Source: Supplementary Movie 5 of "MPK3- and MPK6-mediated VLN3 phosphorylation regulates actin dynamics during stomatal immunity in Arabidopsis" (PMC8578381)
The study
The authors ask whether VLN3 and its phosphorylation by the kinases MPK3 and MPK6 matter for actin in guard cells and for plant defence against bacteria. They combine plant genetics and live imaging with tests on purified proteins.

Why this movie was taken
It belongs to a cell-free set comparing VLN3 forms, with and without kinases. No cells are present. Prepolymerized actin filaments labelled with Oregon green (shown in grey) adhere to the cover glass of a perfusion chamber and are imaged by TIRF microscopy. Here the protein is VLN3 S779D, in which serine 779 is replaced by aspartate, a change often used to mimic phosphorylation; no kinase is listed. It was perfused in at 1 nM with 10 µM free calcium; whether the first frame precedes its arrival is not stated. Single panel, 40 frames, about 1 s apart; printed clock 0 to 39 s. Scale bar 2 µm. The bright round spots are not identified.

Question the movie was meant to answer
How do individual actin filaments behave over time with this VLN3 mutant?

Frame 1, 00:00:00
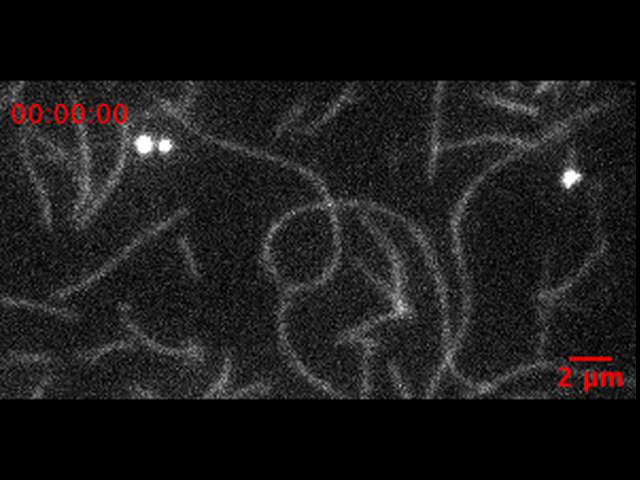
The system is a reduced one: preassembled actin filaments stuck to glass, meeting a single plant regulator. Each filament is a polar helix of actin subunits, and Oregon green on the actin makes its whole length visible. VLN3 belongs to the villin/gelsolin family, whose gelsolin-like domains bind actin and, in many members, cut filaments when calcium is micromolar; purified Arabidopsis and rice villins gave the direct evidence for cutting by plant villins (PMC7744591). A C-terminal headpiece adds a second actin-binding site that can support bundling. The 10 µM calcium here should therefore permit severing. Serine 779 probably lies in the linker before the headpiece, and the aspartate puts a negative charge there, testing whether a phosphate-like change alone alters activity without MPK3 or MPK6. Cutting would appear as new gaps within a filament, whereas depolymerization would shorten it from its ends and bleaching would dim it throughout.

At 0 s the filaments are largely intact. Several run unbroken for about 10 µm or more. One comes from beside the paired bright spots, appears to turn through a loop roughly 4 µm across, crosses itself and continues as a tail toward the long right-hand filament; the bend is probably held by attachment to the glass. Shorter pieces are also present, but a single frame cannot show whether VLN3 made them. Filaments cross or run together at several places, and the brighter stretches there may be simple overlap rather than bundling.

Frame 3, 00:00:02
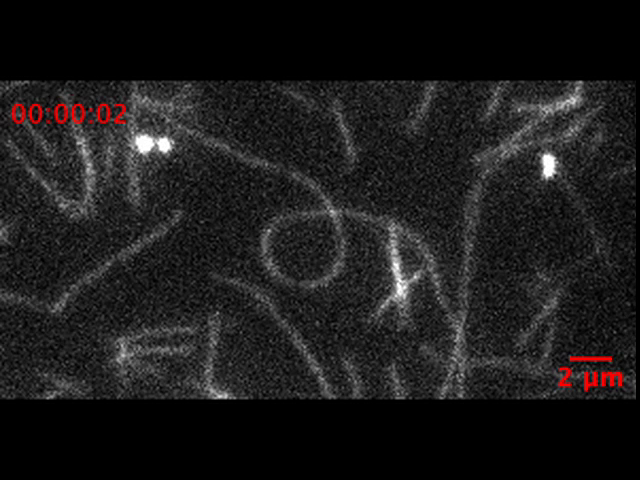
The filaments are mainly bending and swinging between their anchor points, probably driven by thermal motion or residual flow, and no break is clear yet. They are held more loosely than my first note implied: within 2 s the long filament right of the loop shifts sideways and free ends point in new directions.

The looped filament stays continuous and rounds out. The filament below it, which had seemed joined to the loop, now lies apart with a free upper end. It shows more length than before, so it was probably a separate filament that touched the loop and swung away, rather than a piece VLN3 S779D cut off.

On the far right, a dim curved filament now has a gap. That could be a first cut, or a segment lifted out of the thin TIRF layer, and only a lasting gap would favour severing. Just right of the loop, several filaments meet at a brighter crossing, which overlap could explain without bundling.

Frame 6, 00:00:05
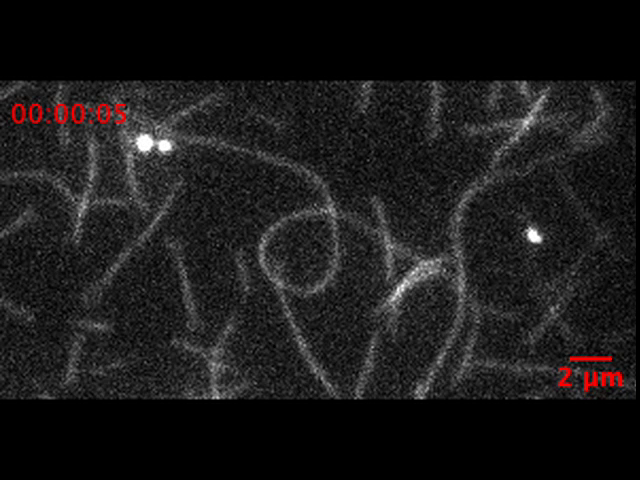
The filaments keep writhing between anchor points, and no cut is established yet. On the left, what looked like one long kinked filament is probably two filaments that touch: at 3 s their ends overshoot each other where they meet, at 4 s they look joined again, and at 5 s they lie apart. That parting therefore fits a lost contact better than severing by calcium-activated VLN3 S779D, and it shows that a gap alone cannot identify a cut while filaments move this freely.

The loop persists, and the filament below it swings back into contact, supporting the view that they are separate. Beyond the loop, the crossing filaments rearrange into a bright arc beside the long right-hand filament. Their changing arrangement fits mobile overlap or folding better than a stable bundle. The loop's tail runs through this tangle and still traces faintly to the right-hand filament, so it is probably whole. The far-right gap remains unresolved because that dim filament fades in and out.

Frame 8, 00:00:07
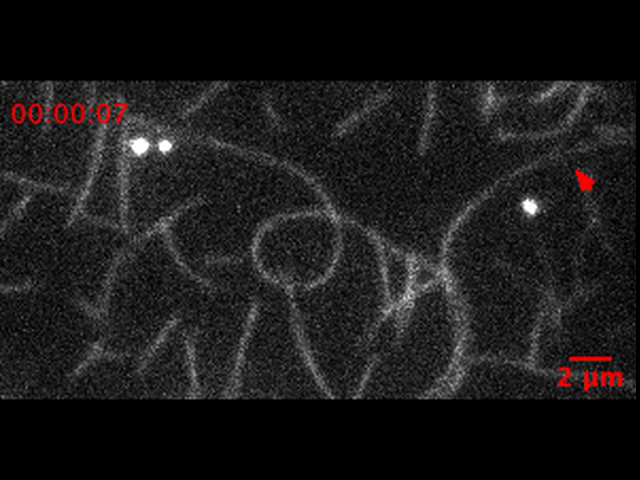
The authors' first arrow marks a possible VLN3 S779D cut near the outer end of the long right-hand filament. At 5 s another strand lies against its upper part, giving a fork. By 6 s only a single arc reaches toward the upper right, and at 7 s this arc thins beside the arrow, with dim signal continuing toward a strand beyond. A gelsolin-like cut leaves two ends free to move apart, but a stretch lifting out of the TIRF layer would thin in the same way; a lasting gap would decide.

On the left, the long arm is now met on its side by a shorter strand. This is probably the separate rod, about 4 µm long, that lay just to its right at 5 s, so it is a new contact rather than the earlier pair rejoining.

The loop's tail traces clearly to the right-hand filament. The bright arc there has opened into several thinner strands, further favouring overlap over stable bundling.

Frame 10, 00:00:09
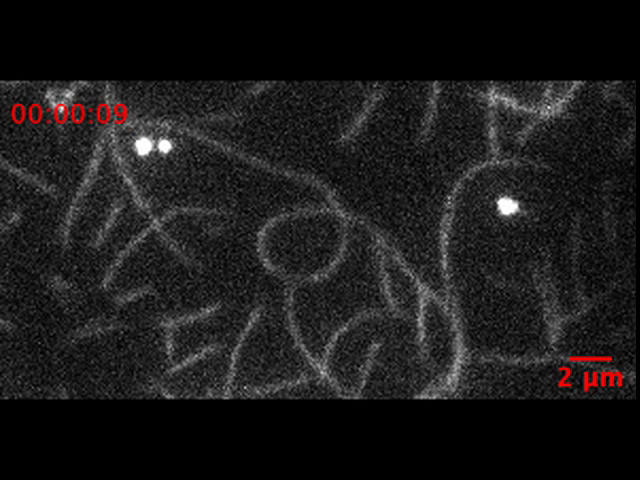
The break marked at 7 s gains some support, because the long right-hand filament now looks as though it has a free end. At 8 s its arc stops short, with a separate dim strand nearly 2 µm beyond it, and by 9 s it has bent inward into a hook with no continuation past its tip. This is what a filament severed by calcium-activated VLN3 S779D would do, but the tip moves only a little over 1 µm, so an outer stretch lifting out of the TIRF layer remains possible. The remaining arm keeps roughly its earlier length, so rapid loss of subunits from the new end is not evident. The distal piece cannot be followed; it may have diffused away.

On the left, the short strand now crosses the long arm as an X, so the two move separately. At 9 s this strand also lines up with the filament hanging from beside the paired spots and reads as one run of about 7 µm; at 8 s the two were apart, so this is probably end-to-end contact. Several short pieces lie below them, possibly severing products, but I cannot trace their parents. The tangle beside the loop keeps loosening, so stable crosslinking there is unlikely.

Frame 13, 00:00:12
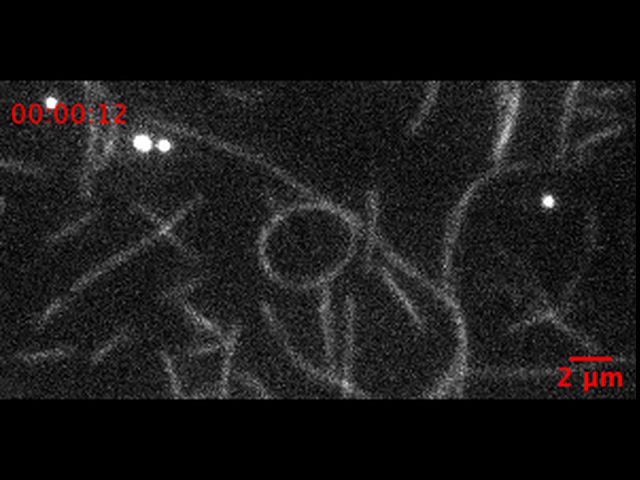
No lasting cut by VLN3 S779D is clear in these 3 s; the filaments mainly exchange contacts. On the left, the strand that at 9 s ran unbroken from the X up toward the paired spots is in two by 10 s, and its lower 4 µm or so moves independently through 12 s. The two parts were already separate at 8 s, so this is probably an end-to-end contact made and lost rather than severing. The other arm straightens and now spans more length, about 10 µm instead of 7, which probably reflects a lifted stretch returning to the glass or alignment with a neighbour, since several micrometres of growth in 3 s is implausible.

The arm left by the marked break swings outward again, but its tip fades out close to other strands, so whether that break lasts stays open. Above it, two converging filaments merge into one brighter stretch at 12 s: overlap or brief bundling, which only persistence would separate. The loop remains uncut despite its curvature, so bending alone does not make severing immediate.

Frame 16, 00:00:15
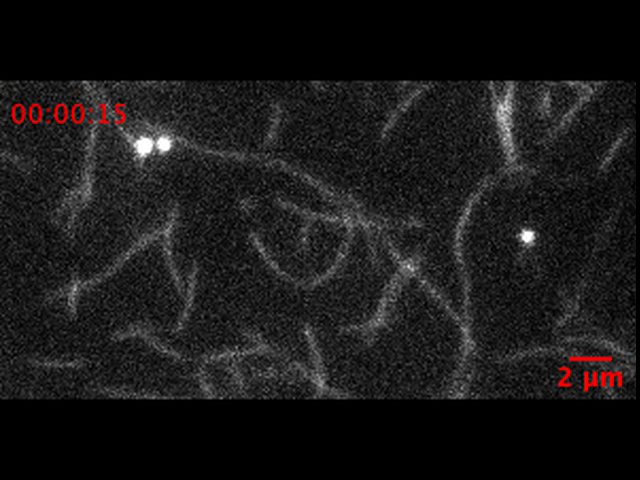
The looped filament is now severed, the clearest evidence yet that VLN3 S779D cuts actin at 10 µM calcium. At 13 s, the authors' arrows mark two breaks: one in the loop's upper left, the other in its tail toward the long right-hand filament. By 14 s the loop has opened into a U, and a nearly straight piece about 7 µm long crosses its right arm. That length roughly matches the stretch between the two breaks, so this piece was probably excised, then straightened as its bending energy was released. The U still continues through its right arm into the filament from the paired spots, so the loop was one filament crossing itself rather than a closed ring.

The U and the straight piece persist at 15 s, so lifting out of the TIRF layer is an unlikely explanation. Neither shortens visibly, favouring cutting over end depolymerization. The tail's stub now meets other short pieces, so its apparent reconnection may be overlap. Bending strain may have helped, but the tail break was on a gentler curve.

On the left, the hanging filament and the X's short strand line up again at 13 s and are apart by 15 s. Repeated joining and parting supports contact between two filaments there, not a cut.

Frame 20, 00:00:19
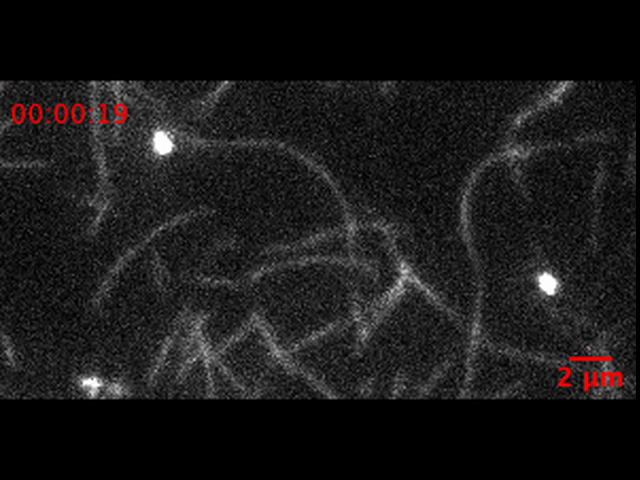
The opened loop is probably cut again, this time from the filament that runs to the paired spots. At 15 s the U's right arm still continues into that filament. At 16 s the authors' arrow marks this join, just below the crossing filaments, and within that second the U straightens into a rod about 5 µm long. Losing its attachment there would let the actin helix's stiffness unbend it, although its right end stays so close to the tangle that simple release from a contact remains possible. The U measured about 7 µm, so some of its length is probably hidden in the tangle or outside the TIRF layer. It does not steadily shorten: by 18–19 s it and the neighbouring strand, probably the earlier excised piece, shift and bow together, and I can no longer assign each one confidently.

On the left, the long arm loses its hanging partner between 16 and 17 s and then moves alone. That strand crossed the arm earlier, so this is probably a contact lost.

At 16 s and again at 18–19 s a faint strand continues outward from the right-hand arm, reaching about 3 µm farther at 19 s than at 17 s. The break marked at 7 s is therefore less secure: the arm may be touching another piece end to end, or an uncut outer stretch may move in and out of the TIRF layer. The merged stretch above it thins, then rearranges, favouring transient overlap over bundling. The main curve stays continuous, so cutting at 1 nM is sporadic.

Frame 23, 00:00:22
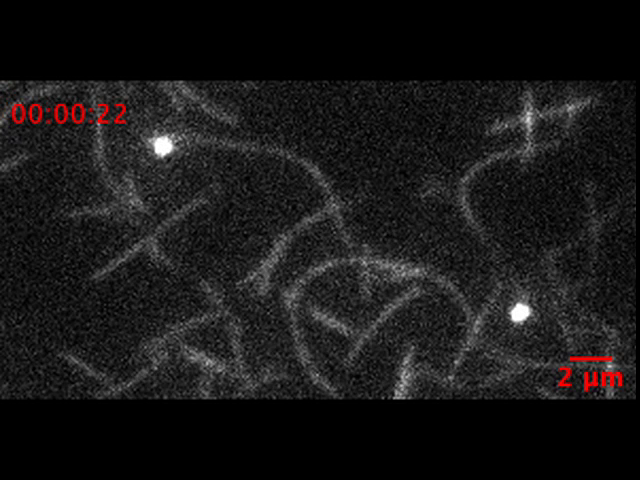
The right-hand filament dims partway along its main curve, but a cut by VLN3 S779D is not established there. At 20 s it still traces down to its junction with the filament from the tangle. At 21 s its signal fades over roughly 3 µm above that junction while the lower part straightens into a rod, and the faint stretch remains at 22 s. A cut would release bending energy and let the lower part straighten, but the signal falls away gradually on both sides and stays slightly above background. That fits a stretch lifting out of the TIRF layer better than two sharp new ends.

Beside it, a broad arch more than 10 µm long is present at 22 s. Filaments cannot grow that fast, so it is probably several existing pieces lying end to end or overlapping; end-to-end annealing cannot be judged from one frame. The upper-right strand detaches, then crosses another, again favouring transient contact over bundling.

The left arm bows and straightens but keeps roughly 7 µm, so its ends are not visibly depolymerizing.

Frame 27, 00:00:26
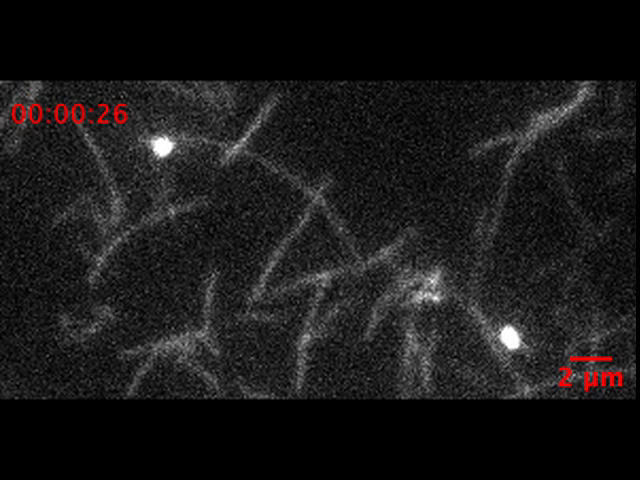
VLN3 S779D may cut the right-hand filament near its lower end. At 24 s the filament traces continuously through the stretch that had faded at 21–22 s, so it is intact there. The authors' arrow at 24 s marks its lower end, and by 25 s the last 1–2 µm can no longer be traced. At 26 s the lower part blurs and is too faint to show where the filament ends. Severing followed by escape of the freed piece fits, but lifting out of the TIRF layer would look much the same.

The broad arch falls apart, supporting an assembly of shorter filaments rather than annealing. Its left limb lines up with the neighbouring arm at 23–24 s, then separates at 25 s, so that parting is probably a lost contact rather than a cut. Its right limb detaches, and a straight rod lies near its former crest by 26 s.

The bright clump beside it and the newly aligned upper-right strands could be overlap or brief bundling.

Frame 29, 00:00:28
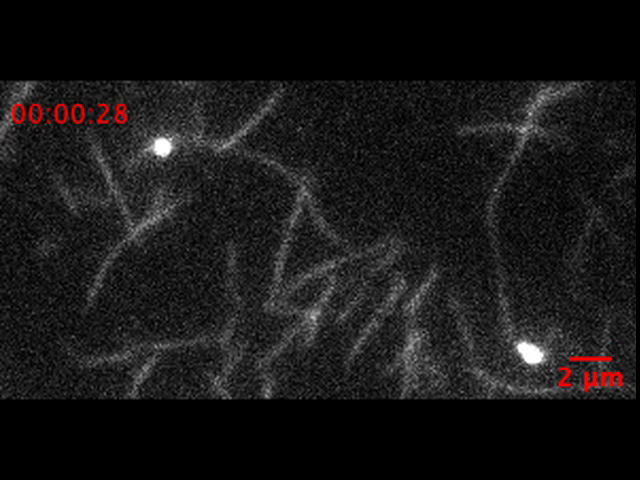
No new cut by VLN3 S779D is clear in these 2 s; the filaments mainly change position and contacts. The right-hand filament is again traceable at 27 s, and by 28 s it runs unbroken for about 10 µm from the upper-right strands to the bright spot, so its dim lower part at 26 s had not been lost. The cut marked at 24 s could still lie at or beyond this end. The spot shifts about 1 µm and the filament's lower end stays beside it, so the two may be attached.

The bright clump resolves into short, separately moving rods, and the aligned upper-right strands splay into a crossing. Both changes favour overlap over stable bundling. The many rods of about 2–4 µm fit accumulated severing products, but their parents cannot be traced. The left arm still measures roughly 7 µm, again showing no obvious end depolymerization.

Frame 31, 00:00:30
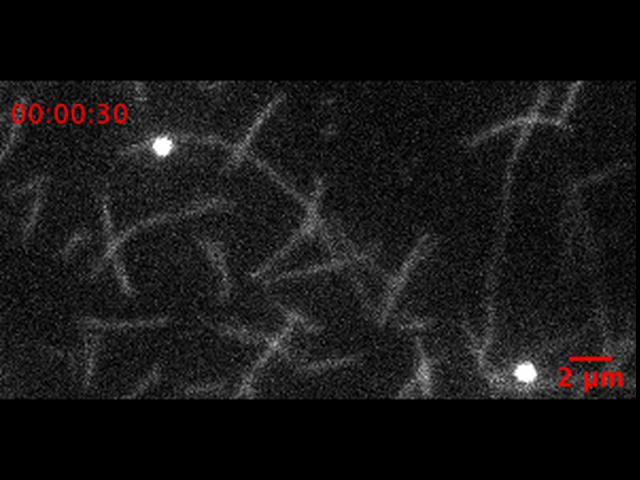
No clear new cut by VLN3 S779D appears; the actin population mainly reorients and swaps contacts. In the centre, a strand and a rod meet at a sharp corner at 29 s, but by 30 s the rod lies apart, straight and nearly 5 µm long. Because similar rods were already separate at 28 s, this is probably a contact made and lost rather than severing. Below the left arm, a strand of about 7 µm gives way to shorter pieces, including one near 4 µm; blur at 29 s leaves cutting and the parting of aligned pieces equally possible.

The right-hand filament straightens while remaining traceable for over 10 µm. Its lower part swings to about 2 µm from the bright spot, with only faint signal between them, weakening my suggestion of attachment. The left arm still measures about 7 µm as its partner changes from abutting to crossing it, consistent with mobile overlap and no rapid end depolymerization.

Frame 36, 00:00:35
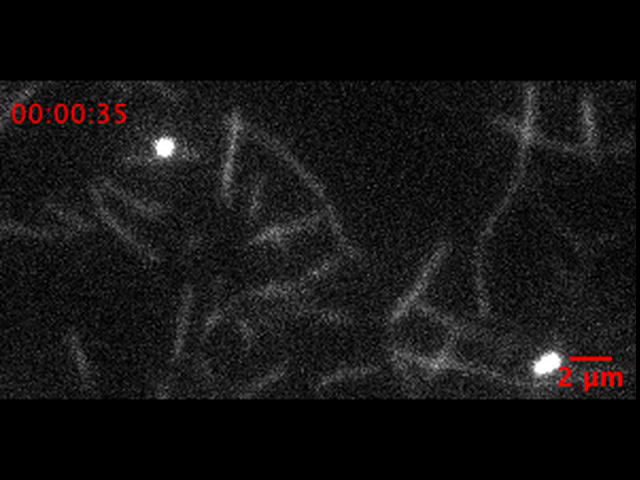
VLN3 S779D now probably severs the left arm, which had stayed near 7 µm for many seconds. It is still continuous at 31 s, when the authors' arrow marks it. By 32 s a gap separates an upper piece of about 3 µm from the part crossing its partner. The two then move independently, and short pieces remain nearby through 35 s. A sudden break after a long period of constant length fits calcium-activated cutting rather than gradual loss of subunits from the ends.

The second arrow marks the strand linking the upper bright spot to the central filaments. By 32 s only a short stub leaves the spot, and the link does not return. The central arc swings freely but stays long, so this is probably a cut, although a lost contact between touching filaments is possible.

The right-hand filament parts from the strand beside the lower spot yet keeps roughly 10 µm, so that contact was probably mere overlap. A Y-shaped junction to its left slides along its rod, also arguing against a stable crosslink.

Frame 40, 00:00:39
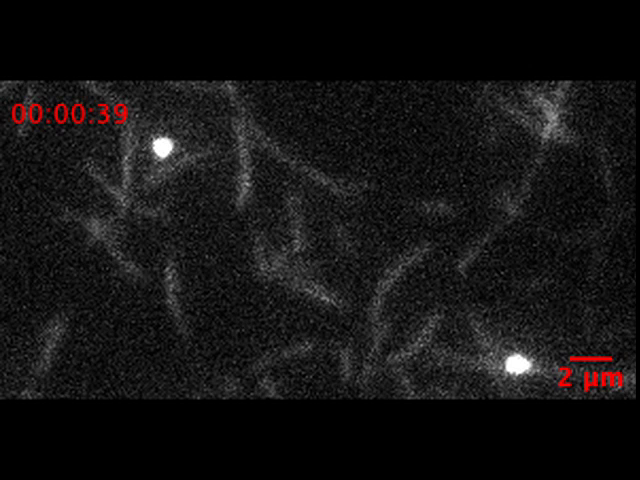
VLN3 S779D probably makes one more cut, at the lower end of the central arc. At 35–36 s the arc meets a strand running back beneath it at a sharp corner. By 37–38 s that join is lost where the authors' arrow then points, and at 39 s the arc swings up with a free tip. Parting of two touching filaments is still possible.

On the left, two pieces align into a strand of about 9 µm at 36 s and are apart again by 38 s, so contact without annealing explains it. The right-hand filament ends higher at 39 s, but with no later frame, cutting and lifting out of the TIRF layer cannot be separated. The same limit applies to the brightening upper-right tangle.

Over 39 s, sporadic breaks and independently moving pieces fit retained calcium-dependent severing by S779D, without stable bundling. Free ends per filament length rise by roughly a third. In the companion movie with MPK3 and no listed VLN3, filaments stay long over the same time and free ends barely change, so light alone probably does not cause the breaks here, if the illumination was the same.

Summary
This cell-free system pairs preassembled, loosely glass-bound actin filaments with 1 nM VLN3 S779D. VLN3 is a villin/gelsolin-family protein, and 10 µM calcium should permit severing by members that cut. At 0 s, many filaments are long, and one crosses itself to form a loop about 4 µm across. A break marked by the authors at 7 s near the outer end of the right-hand filament is uncertain, because a faint continuation reappears there at 16 and 18–19 s. At 13 s the looped filament breaks in two places; by 14 s the loop has opened into a U beside a straightened piece about 7 µm long. At 16 s another probable break frees the U from the rest of its filament, and it straightens. Further candidates follow at 24 s, at 31–32 s, when the left arm and a central strand part, and at 37–38 s. By 39 s shorter, separately moving pieces dominate, and the field is dimmer, probably through fragment loss, movement out of the TIRF layer or bleaching. Between breaks, filaments writhe, touch and separate, so many gaps are only lost contacts. Their ends do not shorten visibly, and no stable bundle is evident.

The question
Partly answered. Individual filaments in VLN3 S779D break abruptly and sporadically along their length, and the pieces then move independently, consistent with calcium-dependent severing. The clearest evidence is the loop, intact at 12 s, marked at 13 s and open at 14–15 s; the left arm at 31–32 s is the next clearest. Several other events could be lost contacts or lifting from the glass. The companion movie with MPK3 and no listed VLN3 keeps long filaments for 39 s with almost no change in free ends per length, whereas here that ratio rises by about a third; light alone is therefore an unlikely cause, if imaging was the same. Calcium dependence is not tested here. The rise falls within the range of the two wild-type VLN3 movies without activated MPK3, and is well below the VLN3 movie with activated MPK3, where filaments are reduced to short rods by about 35 s and almost nothing is left at 39 s. With one movie each and different starting densities, whether the aspartate strengthens severing, or copies phosphorylation fully, requires counting breaks per filament length and time over many fields.

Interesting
First, the tightly curved loop survived about 13 s, then its filament broke at three places within about 3 s, while gentler curves also broke. Bending may assist severing, with VLN3 binding or attachment points setting where it happens. My confidence is low, with so few events; mapping break sites against curvature, using labelled VLN3, would test it.

Second, new ends neither grew nor visibly shrank, and aligned pieces separated again. VLN3 may cap ends after cutting; fragments of a lily villin block elongation at 10 µM calcium (PMC4654503). This is speculative: without free actin, ordinary subunit loss could be too slow to see in 39 s. Longer imaging with profilin–actin, with and without VLN3, would show whether ends are blocked.

Third, one bright spot drifts from the upper to the lower right and lies beside a filament end at 28 s, but they separate by 30 s. It could be an actin or protein aggregate that briefly contacts filaments. I am confident it moves, but not that it binds. Two-colour imaging and VLN3-free controls would identify it.

